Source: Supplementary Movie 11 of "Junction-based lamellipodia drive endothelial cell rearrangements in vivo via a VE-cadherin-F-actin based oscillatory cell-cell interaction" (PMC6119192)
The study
The authors film cell-cell junctions in the growing blood vessels of living zebrafish embryos, and use inhibitors and mutants to study how endothelial cells move relative to each other. One mutant is cdh5(ubs25), a CRISPR-made truncation of the gene for the endothelial adhesion protein VE-cadherin. The protein lacks a portion of its cytoplasmic domain, including the ß-catenin binding site.

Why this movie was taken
It is part of the basic description of the cdh5(ubs25) mutant. It shows the trunk of embryos at 2 days post fertilization in three side-by-side panels, labelled in the frames: left, wild-type; middle, cdh5(ubs25) - mild phenotype; right, cdh5(ubs25) - severe phenotype. The images are greyscale and look like transmitted light; no fluorescent marker is mentioned. No individual vessel is labelled. The clock printed in each panel runs from 00:00:00 to 00:00:10, apparently hours:minutes:seconds, so about 10 s over 150 frames. No scale is given.

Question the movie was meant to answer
What does blood flow in the trunk look like in each of the three embryos, and does it differ between them?

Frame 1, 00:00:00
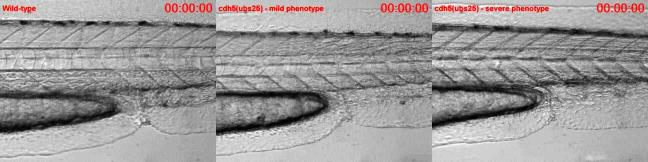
The trunk circulation at 2 days is a simple loop: the heart drives blood tailward through the dorsal aorta, just under the notochord, and the posterior cardinal vein beneath it carries blood back. Intersegmental vessels climb between the muscle segments and join along the back. Endothelial cells build these tubes by moving over one another while staying attached, partly through VE-cadherin. Its cytoplasmic tail normally binds β-catenin and, through α-catenin, couples junctions to actin. The ubs25 protein lacks the β-catenin site, so that link should be lost, and the movie asks whether blood still moves through the resulting vessels. With no vessel label, moving blood cells are the readout.

All three embryos have laid down the same trunk plan, with oblique segment boundaries, a notochord and a tapering yolk extension, so even the severe mutant has no gross loss of trunk tissue here. In the wild type, the strip between notochord and yolk extension has a streaky, granular texture where the aorta and vein should run, probably including blood cells but also vessel walls and neighbouring tissue. A single frame cannot show flow in any embryo. Weak flow could also have a cardiac cause, which this view excludes.

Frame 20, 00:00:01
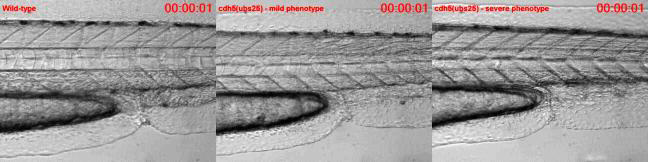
Blood is moving through the wild-type trunk in both directions. Just under the notochord the aorta carries cells tailward, and in the vein beneath it cells return toward the head, while notochord and muscle segments stay still. The aortic grain can be followed in the slow phase between surges and is lost when it surges, so flow is pulsed by the heart. Cells also pass through several intersegmental vessels and the vessel along the back, so the side branches are open too.

The mild mutant also has circulation, but far less of it. Single blood cells, separated by empty stretches, run tailward in a thin thread under the notochord at roughly three muscle-segment lengths per second, and others return headward more slowly in the vein. The loop is therefore closed, with few cells in it and probably a narrow lumen. The severe mutant shows no travelling cells. Weak junction–actin coupling may have left its vessels unopened or disconnected; a failing heart would look the same here.

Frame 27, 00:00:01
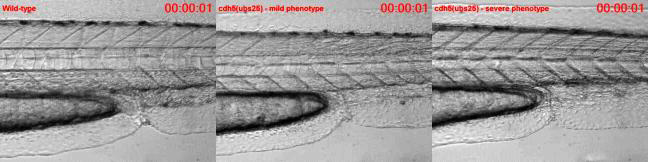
Wild-type blood keeps streaming through the aorta and vein for this half second, which spans about one heartbeat. Aortic cells creep tailward at the start, surge so far between exposures that the pattern no longer matches, then slow again. Returning cells in the vein keep moving headward. Such a swing within one beat fits wide, open tubes driven directly by the heart.

In the mild mutant about five blood cells are spread along the aorta, each advancing tailward steadily enough to follow one by one. A pair of cells travels headward in the vein below. Cells are thus reaching the trunk and coming back, but so few that the muscle behind them stays in clear view.

The severe mutant stays fixed. Zebrafish hearts at this age typically beat two or more times per second, so a pause between beats is an unlikely explanation. Blood cells are probably not reaching this region at all, but whether vessels or heart are at fault remains open.

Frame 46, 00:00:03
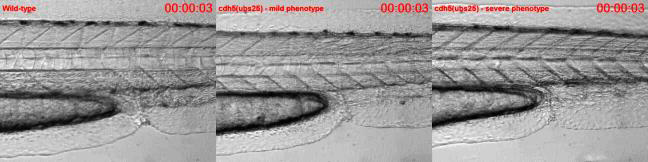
Wild-type blood keeps streaming through the aorta and vein for this longer interval, so the circulation is sustained and not a brief surge. The aortic stream slows and surges about every 0.45 s, a rate of roughly 2.2 per second that fits a beating heart.

The mild mutant keeps a sparse flow. A small group of blood cells leaves tailward along the aorta and only about two new ones follow, while a close pair moves headward through most of the visible vein. Few cells circulate, so gaps of empty vessel dominate. In zebrafish with partial VE-cadherin knockdown, fewer blood cells likewise circulate in the trunk because some are held up in blocked head vessels (PMC2685470); that could apply here but lies outside the view.

The severe embryo shows no such movement over about three seconds, or several heartbeats at the wild-type rate. The mutants already differ: flow is reduced in the mild embryo and undetectable in the severe one. Blocked or discontinuous lumens, or poor pumping, could each explain the severe case.

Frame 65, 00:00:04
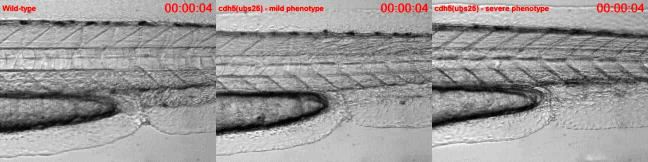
Wild-type blood keeps circulating at a steady level, with the outgoing and returning limbs moving in opposite directions. Cells in the upper stream, under the notochord, go tailward in the aorta, and those in the lower stream go headward in the vein, as a closed, well-connected loop requires. The heartbeat modulates both.

The mild mutant runs the same loop with few cells. Three or four well-separated cells cross the aorta tailward, while a pair nears the headward end of the visible vein and slower cells follow from the tail. Both limbs therefore have a lumen that blood cells can pass, probably a narrow one, since the cells keep to a thread only about half as wide as the wild-type stream.

The severe mutant remains without moving cells. Endothelial cells typically rearrange their junctions over minutes to hours, so these few seconds show only the outcome of earlier vessel building. Defective lumen formation or connection is plausible given the lost β-catenin site, but the stillness alone does not demonstrate it.

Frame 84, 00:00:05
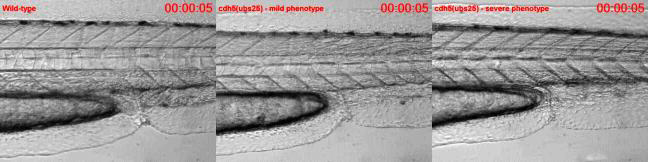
Wild-type circulation continues without visible change, with the aortic stream slowing and surging about 2.2 times per second.

The mild mutant receives a new batch of blood cells. After a sparse spell, four or five cells enter the aorta in quick succession and run tailward one behind another, while a pair leaves headward through the vein and another follows. Supply is therefore irregular, with gaps and clusters, as expected when few cells are in circulation.

The severe mutant stays still through about five seconds in all, roughly ten beats at the wild-type rate. Its muscle segments and notochord nevertheless keep sharp, orderly outlines. Zebrafish embryos can meet their gas-exchange needs by diffusion (PMC8060465), so absent circulation need not mean dying tissue. A vascular or cardiac defect remains the likelier explanation, though this view cannot say which.

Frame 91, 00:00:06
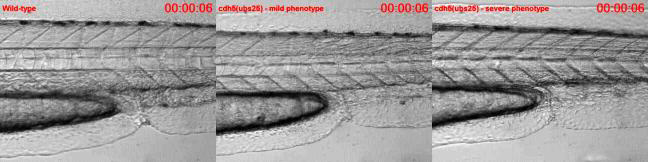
Wild-type blood goes on streaming at no obviously different rate. Behind the tip of the yolk extension, below the dark ventral margin of the muscle, the caudal vein carries a broad stream of returning cells headward from the tail, feeding the vein under the trunk.

The mild mutant shows the same route with fewer and slower cells. A small train of blood cells runs tailward in the aorta as two more enter behind it. In the caudal vein the cells creep headward at well under one muscle-segment length per second, several times slower than in the aorta, and collect from two branches toward the tail. Slow return is expected where cells leave a narrow artery for a wider or branched venous bed.

The severe mutant is unchanged in trunk and tail. If blood cells were entering its tail and failing only on the return, movement should show upstream in the aorta, and none is discernible. Its fault therefore probably lies at or before aortic flow, or affects the whole loop, which still leaves both vessel and heart as candidates.

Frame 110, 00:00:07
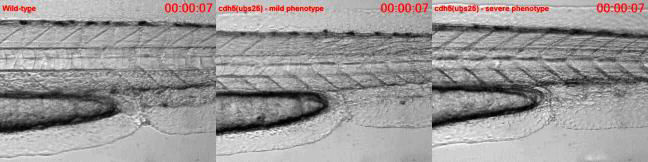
Wild-type blood streams on through the aorta and vein, slowing between beats without stopping: even in the slow phase aortic cells still advance about one muscle-segment length per second. An oblique segment boundary that shows through more clearly therefore does not mark a halt. More likely, fewer cells or a different arrangement of cells lie in the light path.

The mild mutant passes its largest train so far. Several blood cells follow one another tailward through the aorta, each speeding up and slowing gently about every seven recorded steps, close to the wild-type 2.2 per second. Its heart is therefore beating at a similar rate, and the shortage of cells cannot be put down to a slow heartbeat, although weak ejection remains possible. The swing in speed is much smaller than in wild type.

The severe mutant again shows no travelling cells and no pulse. Empty or plasma-filled vessels and collapsed or unopened lumens would both look this way, so the stillness still cannot separate a vessel defect from a heart defect.

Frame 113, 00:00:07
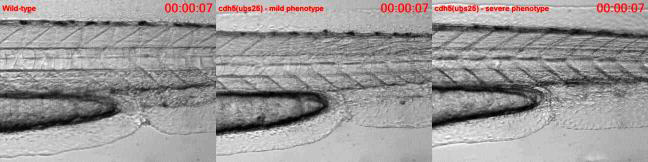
Wild-type aortic blood is surging after the slow point of the beat. Its streaks fail to match from one recorded step to the next, about 0.07 s apart, whereas cells in the vein below can still be matched moving headward. Just before, in the slow phase, aortic cells could be followed, so the loss of match reflects the speed of the surge, probably five or more muscle-segment lengths per second. Published averages for the aorta at this age are near 0.4 mm per second (PMC9598615); without a scale bar an absolute comparison would be a guess.

Even this short interval shows flow in the mild mutant. Individual blood cells step tailward along the aorta at about three segment lengths per second, near the upper end of their gentle pulse, and a few return headward in the vein.

The severe mutant does not change. An interval this short adds little to the evidence for absent flow there.

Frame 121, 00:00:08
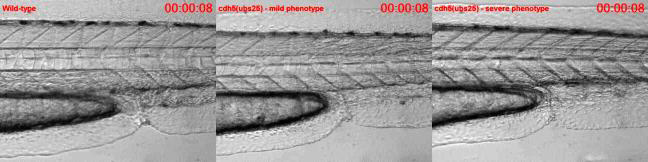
Wild-type blood reaches beyond the axial vessels. Several intersegmental vessels, climbing past the notochord and between the dorsal muscle segments, carry a stream of blood cells, and so does the vessel along the back that joins them. Near the tip of the yolk extension and behind it, at least two neighbouring vessels drain downward and the next one tailward flows upward. This mixture of arteries and veins is what other zebrafish trunks show, with a balanced share of each (PMC6737902). Aorta and vein keep streaming beneath them.

The mild mutant keeps its sparse tailward thread in the aorta and a few headward cells in the vein, but no moving cells are detectable in its intersegmental vessels or along its back. Its perfusion is therefore reduced in the main loop and missing or too sparse to detect in the side branches, which depend on new connections between sprouts.

The severe mutant shows no moving cells in either set of vessels.

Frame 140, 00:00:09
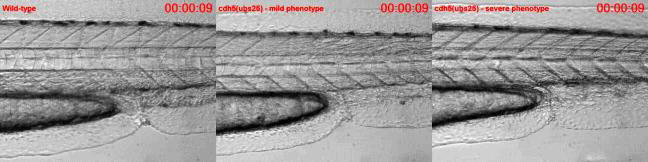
Wild-type blood keeps circulating, and behind the yolk extension it runs as two streams. The aorta carries cells tailward above the dark ventral margin of the muscle and the caudal vein carries them headward below it, while that margin, probably lined by pigment cells, stays in place.

The mild mutant shows the same two limbs on a smaller scale. A further cluster of single blood cells enters its aorta, several venous cells are in transit at once, and the caudal vein keeps moving slowly headward. Its cell supply still comes in clusters with gaps between them.

The severe mutant shows moving cells in neither limb. With about nine seconds covered, a long gap between passing cells is increasingly unlikely. In zebrafish with strong VE-cadherin knockdown, lack of flow accounts for part of the failure to form lumens (PMC2685470). Missing flow, whatever its first cause, could therefore worsen the severe vessels further, so the stillness may be both result and contributor.

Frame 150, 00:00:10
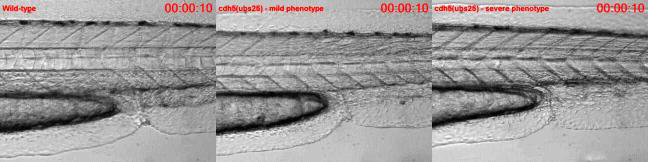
Wild-type blood streams through the aorta, vein and intersegmental vessels right to the end, so this circulation is sustained for the full ten seconds, about 22 heartbeats.

The mild mutant also circulates to the end: single blood cells keep running tailward in the aorta and headward in the vein, with none detectable in its side branches. The severe mutant shows no travelling blood cells at any point. Flow therefore falls in order from wild type to mild to severe, and severity is visible in this readout.

In other zebrafish work, partial VE-cadherin knockdown leaves circulation, whereas strong knockdown abolishes it despite a regular heartbeat, because the heart fails to connect to the veins (PMC2685470). Another knockdown study found the endocardium detached and heart function impaired (PMC2808391), so vessel and heart explanations need not be alternatives. Deciding would require views of the heart and of labelled lumens, and one embryo per class cannot show how consistent the difference is.

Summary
In a 2-day zebrafish the heart drives blood tailward through the dorsal aorta and back through the vein beneath it. Endothelial cells build these tubes while held together partly by VE-cadherin, whose β-catenin site, its usual route to actin, is missing in ubs25. For all 10 s, wild-type blood cells streamed tailward under the notochord and headward in the vein below and behind the yolk extension, pulsing about 2.2 times per second. Aortic cells slowed to roughly one to one and a half muscle-segment lengths per second between beats and surged too fast to follow, probably at five or more. Several intersegmental vessels and the vessel along the back also carried cells, some upward and some downward. The mild mutant circulated throughout, but with single, spaced cells in a thin thread: about three segment lengths per second tailward in the aorta, about one headward in the trunk vein, and slower still in the caudal vein. Their gentle pulse had the same rate as in wild type. No cells were detected in its side branches. The severe mutant showed no travelling cells, although muscle and notochord kept their order. Ten seconds shows only the outcome of vessel building.

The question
Trunk blood flow differs between all three embryos. It is dense, fast and pulsatile in wild type, sparse but continuing around the axial loop in the mild mutant, and undetectable in the severe one. The movie answers this clearly for the axial vessels: spaced single cells in the mild embryo were tracked with the same background noise as in the severe embryo, where no such tracks appear. Very slow flow or cell-free plasma could still be missed in the severe embryo. For side branches, wild-type flow is plain and neither mutant shows any, though rare cells could be missed in the mild one. One embryo per class cannot show how consistent the difference is, and the movie does not reveal its cause.

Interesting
First, the mild embryo pulses at the wild-type rate while carrying far fewer cells, so a slow heartbeat does not explain its reduced flow. Cells may be lost by bleeding, held up elsewhere or weakly ejected. After partial VE-cadherin knockdown, cells stuck in head vessels reduced trunk flow (PMC2685470). Confidence is high for the flow, low for the cause; counting gata1-labelled cells through the whole embryo, with stroke volume, would test it.

Second, the mild embryo perfuses aorta and vein but not visibly the intersegmental vessels, which need new connections between sprouts. Connection or lumen opening there may demand more junction function. The strip between notochord and yolk extension also looks roughly a quarter to a third narrower in both mutants than in wild type, as if the axial vessels were thin. Confidence is moderate for perfusion, low for the strip, because tilt or focus could change it. Labelled endothelium plus dye injected into the bloodstream would distinguish narrow, blocked and leaky vessels.

Third, the severe embryo's muscle and notochord look orderly without visible flow, consistent with oxygen reaching them by diffusion (PMC8060465). Its absent flow could come from a heart not connected to the veins, as after strong knockdown (PMC2685470), or from a defective heart (PMC2808391). Confidence is fairly high for gross structure, low for cause. Imaging the heart and its venous inlet, compared with embryos whose heartbeat is blocked, would separate direct junction defects from effects of lost flow.

